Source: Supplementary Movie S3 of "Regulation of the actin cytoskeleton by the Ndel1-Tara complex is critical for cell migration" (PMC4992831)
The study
The authors work with cultured human SH-SY5Y neuroblastoma cells. They raise or lower the levels of two proteins, Ndel1 (known mainly for its work with microtubules and motor proteins) and Tara (an actin-bundling protein), and examine cell movement and the actin cytoskeleton.

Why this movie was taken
It is one of a set of live recordings used to follow individual filopodia from appearance to disappearance; the set includes control cells and other overexpression and knockdown conditions. Here the cells overexpress Ndel1 alone. The single grey channel is RFP-UtrCH, the actin-binding domain of utrophin fused to RFP, which labels filamentous actin (F-actin); brighter means more labelled F-actin. The authors define filopodia in their length measurements as thin (under 1 µm wide) UtrCH-positive protrusions reaching at least 0.75 µm from the leading edge. Spinning disc confocal, one frame every 10 s, 20 min in total (121 frames). One panel, 512 by 512 pixels; no clock or scale bar is visible in the first and last frames.

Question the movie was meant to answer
How do F-actin and filopodia at the cell edge behave over 20 min in cells with extra Ndel1?

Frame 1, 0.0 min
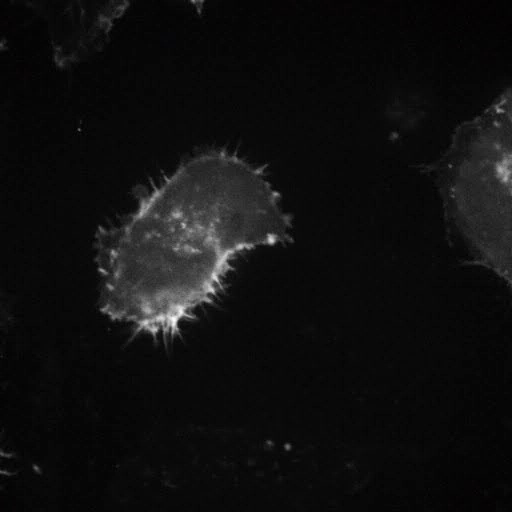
This neuroblastoma cell lives by a balance at its edge: actin filaments grow beneath the membrane while the cortex pulls them back. In filopodia generally, parallel filaments bundled by proteins such as fascin add subunits at the tip, aided by formins or Ena/VASP, and a filopodium lengthens when this assembly outpaces retrograde flow and shortens when it does not. Ndel1 is best known for regulating dynein with Lis1, so the experiment asks whether extra Ndel1 also changes this actin machinery, here without added Tara. UtrCH reports where F-actin is, but not Ndel1, myosin or microtubules.

At the start the cell already carries filopodia around much of its perimeter, unevenly distributed. The longest splay from one end, where their bases merge into an F-actin-rich margin, suggesting that bundles root in a dense cortical network there. Shorter spikes line the flanks, and the opposite, rounded end has a thinner cortex with small tufts. A strong F-actin band follows the concave flank, probably a contractile actomyosin cortex under tension. Puncta cluster in the cell interior, perhaps actin on endosomes or Golgi membranes, or adhesions if the focal plane is basal. One frame cannot tell growing filopodia from retracting ones, or show which end leads.

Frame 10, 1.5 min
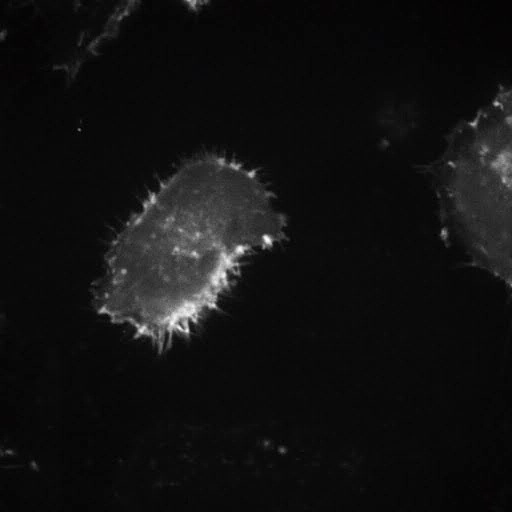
The cell is rebuilding its actin edge within tens of seconds while its body barely moves, so individual protrusions turn over faster than the cell changes shape. At the spiky end, the widely splayed filopodium at the margin's side is gone and the others have been rearranged, yet a long tuft persists. Assembly and disassembly there are roughly balanced.

The concave flank gains a thicker F-actin fringe with more crowded spikes. This points to active polymerization, probably Arp2/3- or formin-driven, so my earlier reading of it as mainly a contractile band was too narrow.

On the opposite side, the cell forms short-lived F-actin folds that brighten by about 0.5 to 0.7 min and then fade as part of that lobe draws inward, probably a ruffle collapsing after poor adhesion. One interior punctum also flares and disappears within about a minute, favouring actin on endosomes over stable adhesions. Without the control movie, none of this can be attributed to Ndel1.

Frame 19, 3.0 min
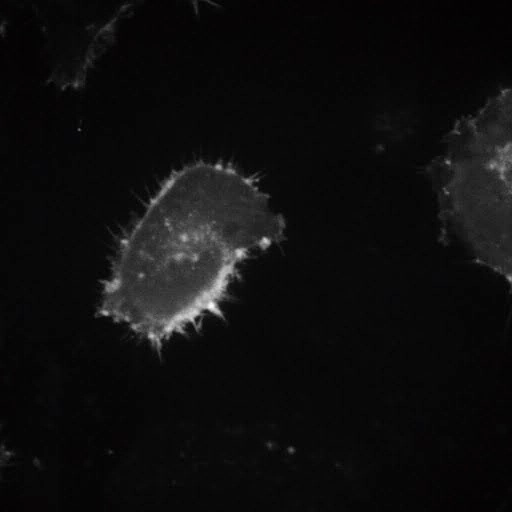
The cell is consolidating its cortex while individual filopodia keep turning over. Along the long convex flank, patchy F-actin gives way to a smoother, continuous line, and the lower part of that edge draws inward, leaving tufts and thin spikes outside it. This probably reflects actomyosin tightening the cortex where adhesion is weak, so some of these spikes may be retraction fibres rather than newly grown filopodia.

At the spiky end, several neighbouring filopodia give way to one dominant spike by about 2.0 min, which persists to 3.0 min. Their bundles may have zipped together at the base, though selective loss of the others would look similar. Along the concave flank, slender filopodia splay out around 2.3 to 2.5 min, then most shorten or vanish while the dense F-actin band remains: the network outlasts the protrusions it supports.

A small F-actin ring forms near the convex edge by 2.3 min and becomes a marginal tuft by 3.0 min, possibly a closing macropinocytic cup or a folded ruffle.

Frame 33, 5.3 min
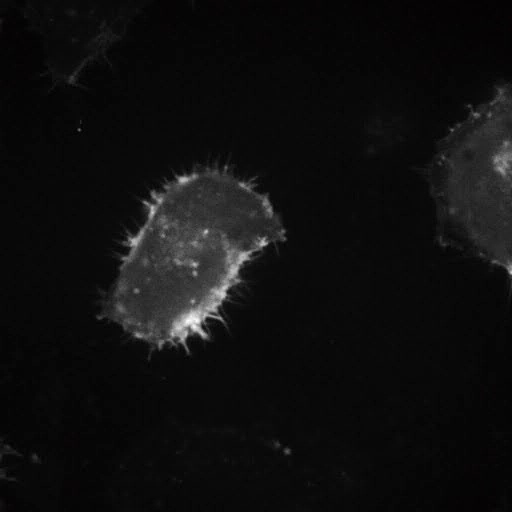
The cell's dense F-actin flank is cycling between absorbing filopodia and launching new ones. The prominent spikes on the concave side and at the spiky end shorten or vanish by 3.8 to 4.2 min, leaving a blunt margin while F-actin concentrates toward that end. A fresh fan of filopodia then emerges from it between 4.5 and 5.3 min. Retrograde flow probably outpaced tip assembly first, then new bundles were nucleated or gathered from the same network; lateral merging could contribute.

The convex flank's smooth cortex, which I described as consolidating, was only temporary: tufts bearing several filopodia each form there from about 3.8 min, suggesting local bursts of polymerization.

At the neighbouring corner, a bright tuft disperses by 3.8 min and the cell body later rounds inward, leaving faint spikes outside, probably retraction fibres still attached to the substrate. One interior punctum nearby lasts the whole interval, so not all puncta are as short-lived as the earlier flare.

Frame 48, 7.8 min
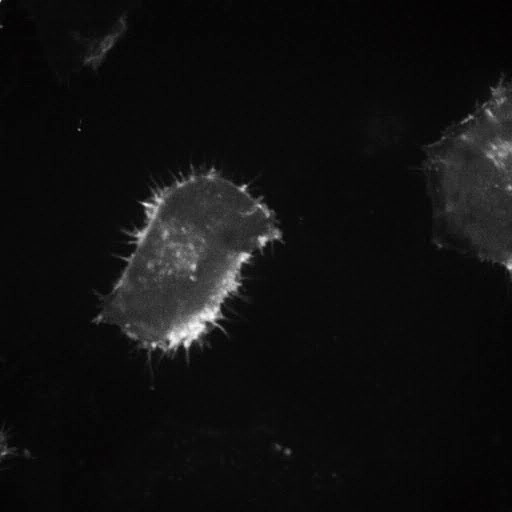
The F-actin-dense flank completes another cycle, which supports the idea that it is a lasting reservoir from which short-lived filopodia arise. Its fan persists to about 6.2 min, then mostly shortens into a compact, ragged network by 6.7 to 7.0 min, and new spikes stand out by 7.8 min. Beside it, one filopodium behaves differently: from about 6.5 min it becomes a very long, thin process, probably because tip assembly exceeds retrograde flow there, although its bright end at 7.8 min is a loose speck it seems to have reached outside the cell.

The convex flank briefly gathers its F-actin into a smooth band around 6.7 to 7.0 min, then bears distinct spikes again. The adjoining corner narrows to a point, probably pulled taut between cortical tension and a remaining adhesion, and its tip carries a small F-actin ring at 7.5 to 7.7 min that shrinks to a bright spot by 7.8 min. At the rounded end, a thin curved F-actin fold appears just inside the margin from about 6.7 min, perhaps a dorsal ruffle.

Interior puncta look like a rounder cluster, but the long-lived outlying one travels outward from about 6.8 min and settles just inside the tapered corner by 7.7 min. If it is an actin-coated endosome, inward transport by dynein would not explain this step.

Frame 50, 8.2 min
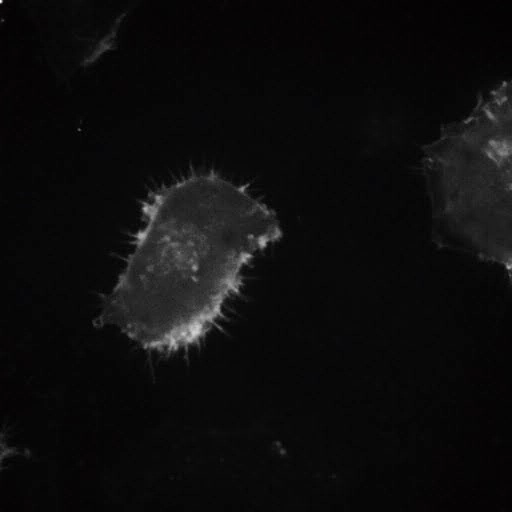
Over these 20 s the cell remodels small parts of its edge while the larger architecture holds. The clearest change is at the tapered corner, where the compact F-actin spot loosens by 8.0 min and reopens as a small ring by 8.2 min. A cup that had sealed would not be expected to reopen, so this second ring looks more like a tip that keeps ruffling or blebbing; a new macropinocytic cup at the same place remains possible, and UtrCH alone cannot separate these.

At the rounded end, the curved F-actin fold breaks up and almost disappears, which fits a transient dorsal ruffle disassembling. On the convex flank, one sharply spiked tuft becomes a blunter F-actin clump, so its filopodia are probably being drawn back into their base.

The dense flank keeps its fan, and the long thin process persists, perhaps slightly shorter. The flank's dimming is not evidence of actin loss, because the neighbouring cell dims too.

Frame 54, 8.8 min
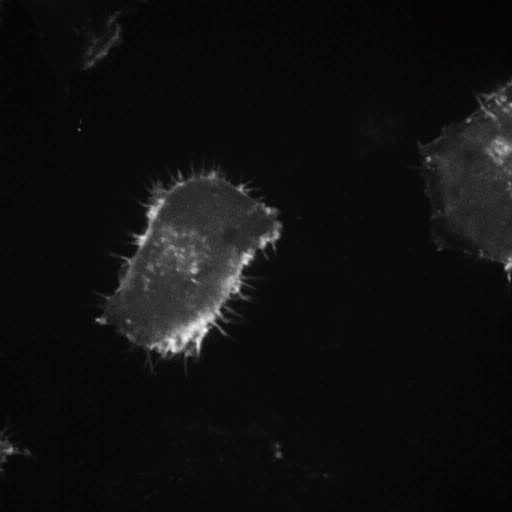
The cell finishes a second opening and closing at its tapered corner while the rest of its edge keeps recycling filopodia. The small F-actin ring there stays open until about 8.7 min, then contracts into a compact bright spot by 8.8 min, one minute after the previous closure. Repeated blebbing or ruffling of a strained tip would fit this rhythm; two macropinocytic cups in a row are also possible.

The long thin process at the spiky end shortens and its outer part bends, so retrograde flow probably now exceeds tip assembly, with slack or drag buckling the bundle. Beside it, the dense margin gathers F-actin into clumps by 8.3 to 8.5 min, then forms thicker, finger-like projections, perhaps bundles merging at their roots. The adjacent fan persists.

On the convex flank, the tuft I read as withdrawing its filopodia bears radiating spikes again, so that blunting was brief. Short new spikes also appear on the lobe beyond the concave flank, where a bright F-actin patch has spread along the rim.

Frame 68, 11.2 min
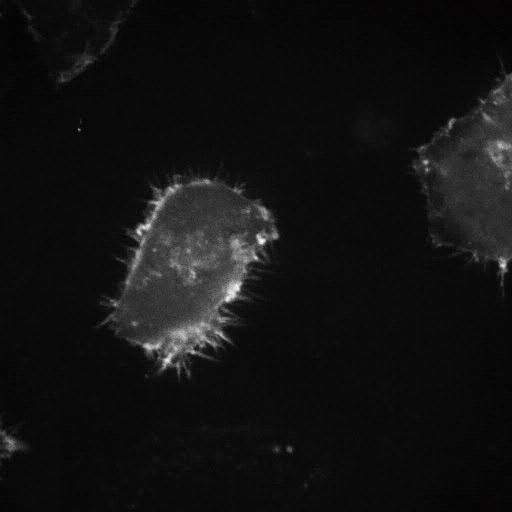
The spiky end pushes forward while its protrusions merge and separate again. Its thick, finger-like projections run together into a ragged, F-actin-dense clump by 9.7 to 10.0 min, yet the cell body's edge there does not fall back: it advances by about 4% of the cell's length between 8.8 and 10.3 min. New network probably fills the gaps between bundles, as branched assembly would, so the fingers are overtaken by the edge rather than simply withdrawn. From about 10.3 min the clump opens into a broad fan of slender filopodia by 11.2 min, while the edge roughly holds its new position. Its F-actin looks less concentrated as the fan spreads, so existing filaments are probably reused alongside new polymerization.

Near the lobe beyond the concave flank, F-actin builds up inside the margin from about 9.2 min and is prominent by 10.8 min, while a bright knot forms on the rim. A ruffle folding back over the cell, or local Arp2/3-driven assembly, could explain this.

At the tapered corner, the compact spot is gone by 9.2 min and the tip blunts, later bearing splayed spikes, so it was no stable anchor. The convex flank again gathers a smooth cortical line, with tufts outside it.

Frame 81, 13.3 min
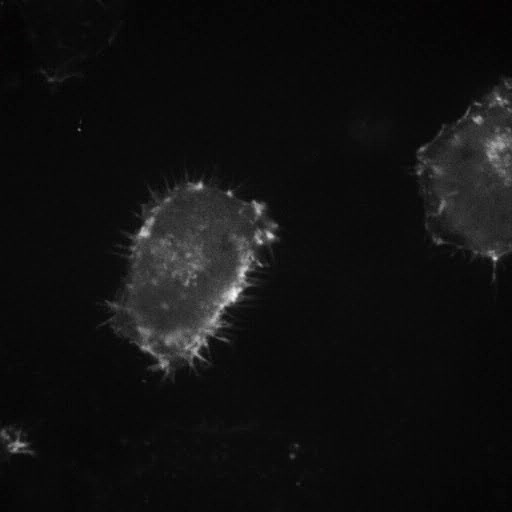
The cell is dispersing its F-actin from continuous bands into smaller foci that carry filopodia. The convex flank's smooth cortical line fades from its lower half by about 12.3 min while F-actin gathers in a patch higher up, so tension there has probably been released or passed to a shorter stretch of cortex.

The rounded end's even rim likewise breaks into discrete bright spots with slender, well-spaced spikes. These spikes lengthen by about half, but their tips stay almost still while the margin withdraws beneath them. Part of their length is therefore uncovered by the retreating cell rather than built at the tip, as expected of retraction fibres or of filopodia anchored at their ends.

The spiky end's fan keeps some long filopodia to about 12.3 min, then mostly shortens by 13.3 min without a dense clump forming, so disassembly probably keeps pace with inflow.

Near the lobe, the internal F-actin build-up fades after 12.3 min and the rim resolves into separate knots, fitting a transient ruffle. The neighbouring concave flank keeps its band and short filopodia, again the most durable site.

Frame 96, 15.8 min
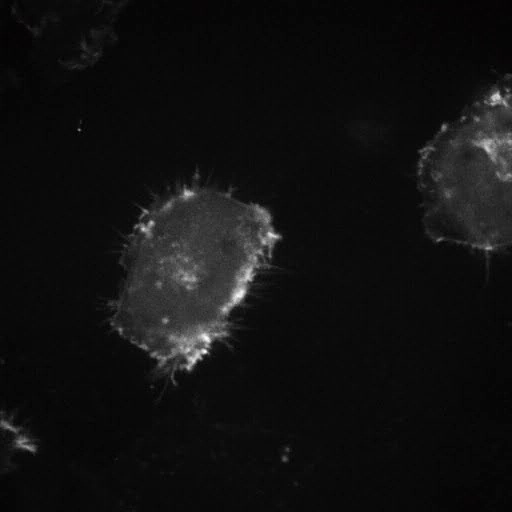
The spiky end goes through another rebuild, which again looks like one F-actin store being reshaped. Its separate filopodia first give way to a compact, ragged network by about 14.2 min. A long process then extends from it by 14.7 min, and by 15.8 min F-actin is concentrated in a clump on one side, with thin, bent processes trailing beyond it. The bending suggests these bundles are poorly attached or being pulled inward from their roots, though some could be retraction fibres.

The lobe's separate F-actin knots join into a more continuous rim by 15.8 min, perhaps through renewed branched assembly. On the convex flank, the upper patch opens into a spiky tuft by 14.2 to 14.7 min, probably a small ruffle. The dispersal into foci I described was therefore partial and reversible.

The concave flank's dense band shortens but still bears fine filopodia. The rounded end keeps withdrawing beneath spikes whose tips barely move, the same pattern as before, so anchored spikes or retraction fibres still fit there. The inner puncta stay spread over a broadly similar area.

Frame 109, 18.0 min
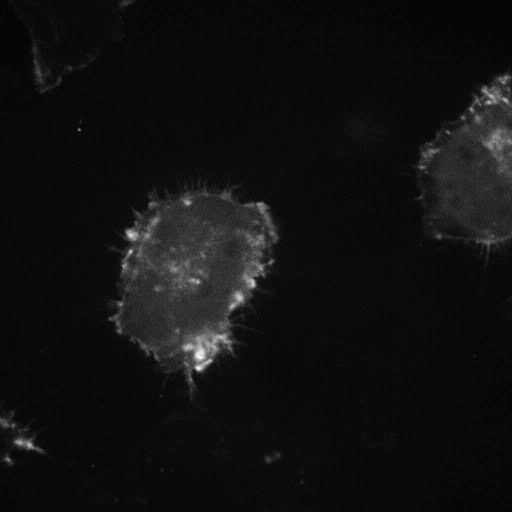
The cell now breaks up its most persistent F-actin store, the dense band on the concave flank. The band is continuous until about 16.5 min, concentrates around a bright knot by 17.0 min, and is a row of separate foci by 18.0 min, still bearing fine filopodia. Between the knot and the spiky end the edge notches inward by 17.7 to 18.0 min, which supports local contraction clumping the network while the filaments between disassemble, although unequal advance of the two sides would also leave a notch. My description of this band as the most durable site holds for its position, not its continuity.

At the spiky end, several processes converge on one root at 16.5 min, a straight spike stands out by 17.7 min, and it remains beside a compact clump at 18.0 min. Convergence at the root suggests bundles zippering together, though a fresh spike is possible. Beside it, one long thin process lasts about 2 min with its outer end shifting only slowly, so not every protrusion here is brief. F-actin also shifts toward the concave side.

On the convex flank, F-actin gathers into a knob that bulges beyond the margin by 18.0 min, probably a small ruffle, while the rounded end carries a row of short, spaced filopodia.

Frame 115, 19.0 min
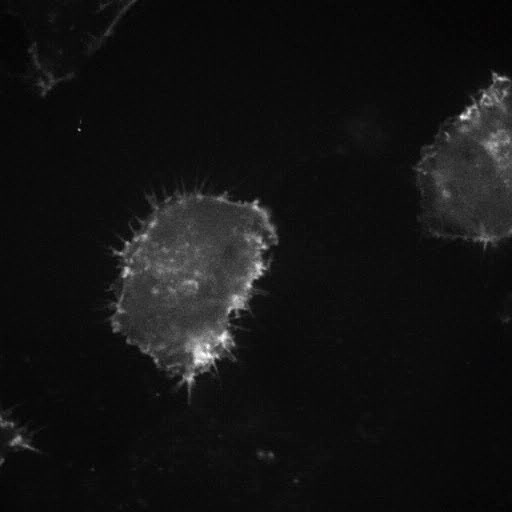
The cell is turning compact F-actin stores back into filopodia. On the convex flank, the knob starts to sprout spikes by 18.3 min and is replaced by a group of slender filopodia by 19.0 min, as expected if a small ruffle's network is reorganized into parallel bundles. The rounded end's spikes show no tip advance: their tips stay in place or slip slightly inward as the margin withdraws, so I see no sign that tip assembly is outpacing retrograde flow there, and some are probably retraction fibres.

At the spiky end, the compact clump loosens from 18.2 min. F-actin extends into the base of the dominant spike, and by 18.7 to 19.0 min that base is a bright node with short side spikes. Several bundles sharing one root would fit this, whether they split from the spike or grew anew. Short filopodia also emerge from the rest of the margin.

The concave flank's foci rejoin into a more continuous band by 19.0 min while fine filopodia persist, so the break-up I described was brief rather than a loss of this F-actin store.

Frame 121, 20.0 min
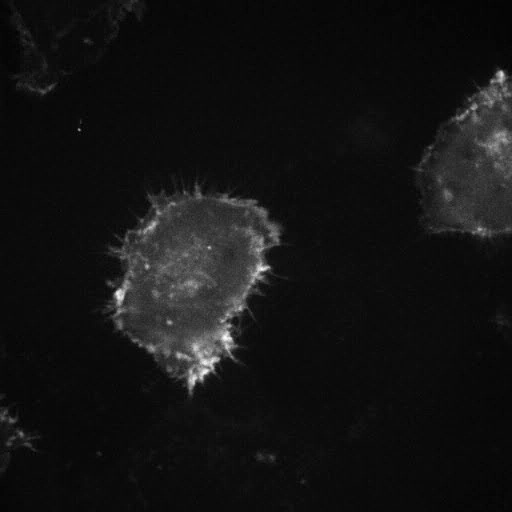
The cell ends the recording still exchanging F-actin between filopodia and cortex. On the convex flank, a stubby, F-actin-rich protrusion appears by 19.3 min, stands out and curls by 19.5 min, then gives way to a bright cortical patch by 19.8 to 20.0 min, as expected if retrograde flow or contraction draws its bundle into the network.

At the spiky end, the dominant spike shortens from about 19.5 min while the F-actin behind it spreads into its base, leaving a dense wedge with a short tip. The concave flank's lower knot disperses, but fine filopodia remain and a bright focus forms higher up. Next to it, the lobe's rim broadens outward, probably a small ruffle.

One interior punctum well behind the spiky margin brightens strongly after 19.5 min and shifts slightly inward, and others appear elsewhere in the cell at the same time. Fresh actin on endosomes is possible, but so is a small change of focus.

Throughout the 20 min the edge turns over repeatedly while the cell crawls slowly: its spiky end has advanced by about a fifth of a cell length and its rounded end has withdrawn by about a sixth. Whether extra Ndel1 changes that turnover or movement requires many control cells.

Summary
The cell keeps F-actin in a cortical network and reshapes it locally into filopodia, tufts and ruffles. In filopodia generally, tip assembly competes with retrograde flow and disassembly; UtrCH shows the resulting F-actin, not those rates. The spiky end repeatedly exchanges fans for denser network: a fan by 5.3 min, thick fingers at 8.8, a merged clump near 10.0, a new fan at 11.2, a clump with bent processes at 15.8, and a dense wedge at 20.0. The convex flank alternates between smooth cortex and spiky tufts. The concave flank keeps an F-actin band, fragmented near 18.0 min. Its original indentation becomes shallower from about 9 min, and a new notch opens lower down, next to the spiky end, by 18.0 min.

The cell also crawls slowly, with its most F-actin-rich end leading. Over 20 min the spiky end advances by about a fifth of a cell length and the rounded end withdraws by about a sixth, while a neighbouring cell moves another way, so this is not drift of the field. The merging of fingers between 8.8 and 10.3 min goes with forward movement of the edge, not collapse.

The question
With extra Ndel1, the cell bears filopodia around most of its edge throughout. The pattern of spikes just outside the edge loses about half its correlation within 30 s, yet some sites carry spikes for several minutes and one long process lasts about 2 min. Filopodia commonly emerge from and shorten back into F-actin-dense cortex, which outlasts them, and the richest sites are the leading end and the adjoining concave flank.

The movie answers the descriptive question partly: the behaviour is clear, but crowded bases hide some origins, and individual lengths and lifetimes were not measured throughout. It cannot show an Ndel1 effect. The cell in the control movie also carries filopodia on its flanks and front and rearranges them on a similar time scale, and one cell per condition cannot establish a difference. Related work gives a reason to look: Tara brings Ndel1 to the cell periphery, and lowering NDEL1 in SH-SY5Y cells reduced recovery of bleached F-actin label (PMC6927744).

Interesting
First, spikes on the withdrawing rounded end lengthen between 11.2 and 15.8 min because the margin retreats while their tips barely move. Some are therefore probably retraction fibres that would pass the filopodia definition; the geometry is measured, the identity is not. Retraction fibres and filopodia can also convert into one another (PMC2910478). Labelling fascin or myosin X, and imaging adhesions at the tips, would help separate them.

Second, the concave flank moves outward over most of the movie while carrying a dense F-actin band. I first read the band as contractile, but protrusion from branched actin now seems at least as likely; the outward movement is clear, the cause is not. The break into foci with a notch near 18.0 min suggests contraction can act there too. Imaging myosin II and Arp2/3 together, then inhibiting each, would test this.

Third, the tapered corner forms a small F-actin ring twice, at 7.5 to 7.7 and 8.2 to 8.7 min, each time shrinking to a spot. Repetition makes one sealing macropinocytic cup unlikely; repeated blebbing or ruffling, or successive cups, remain possible. Fluorescent dextran with a membrane marker would distinguish them.

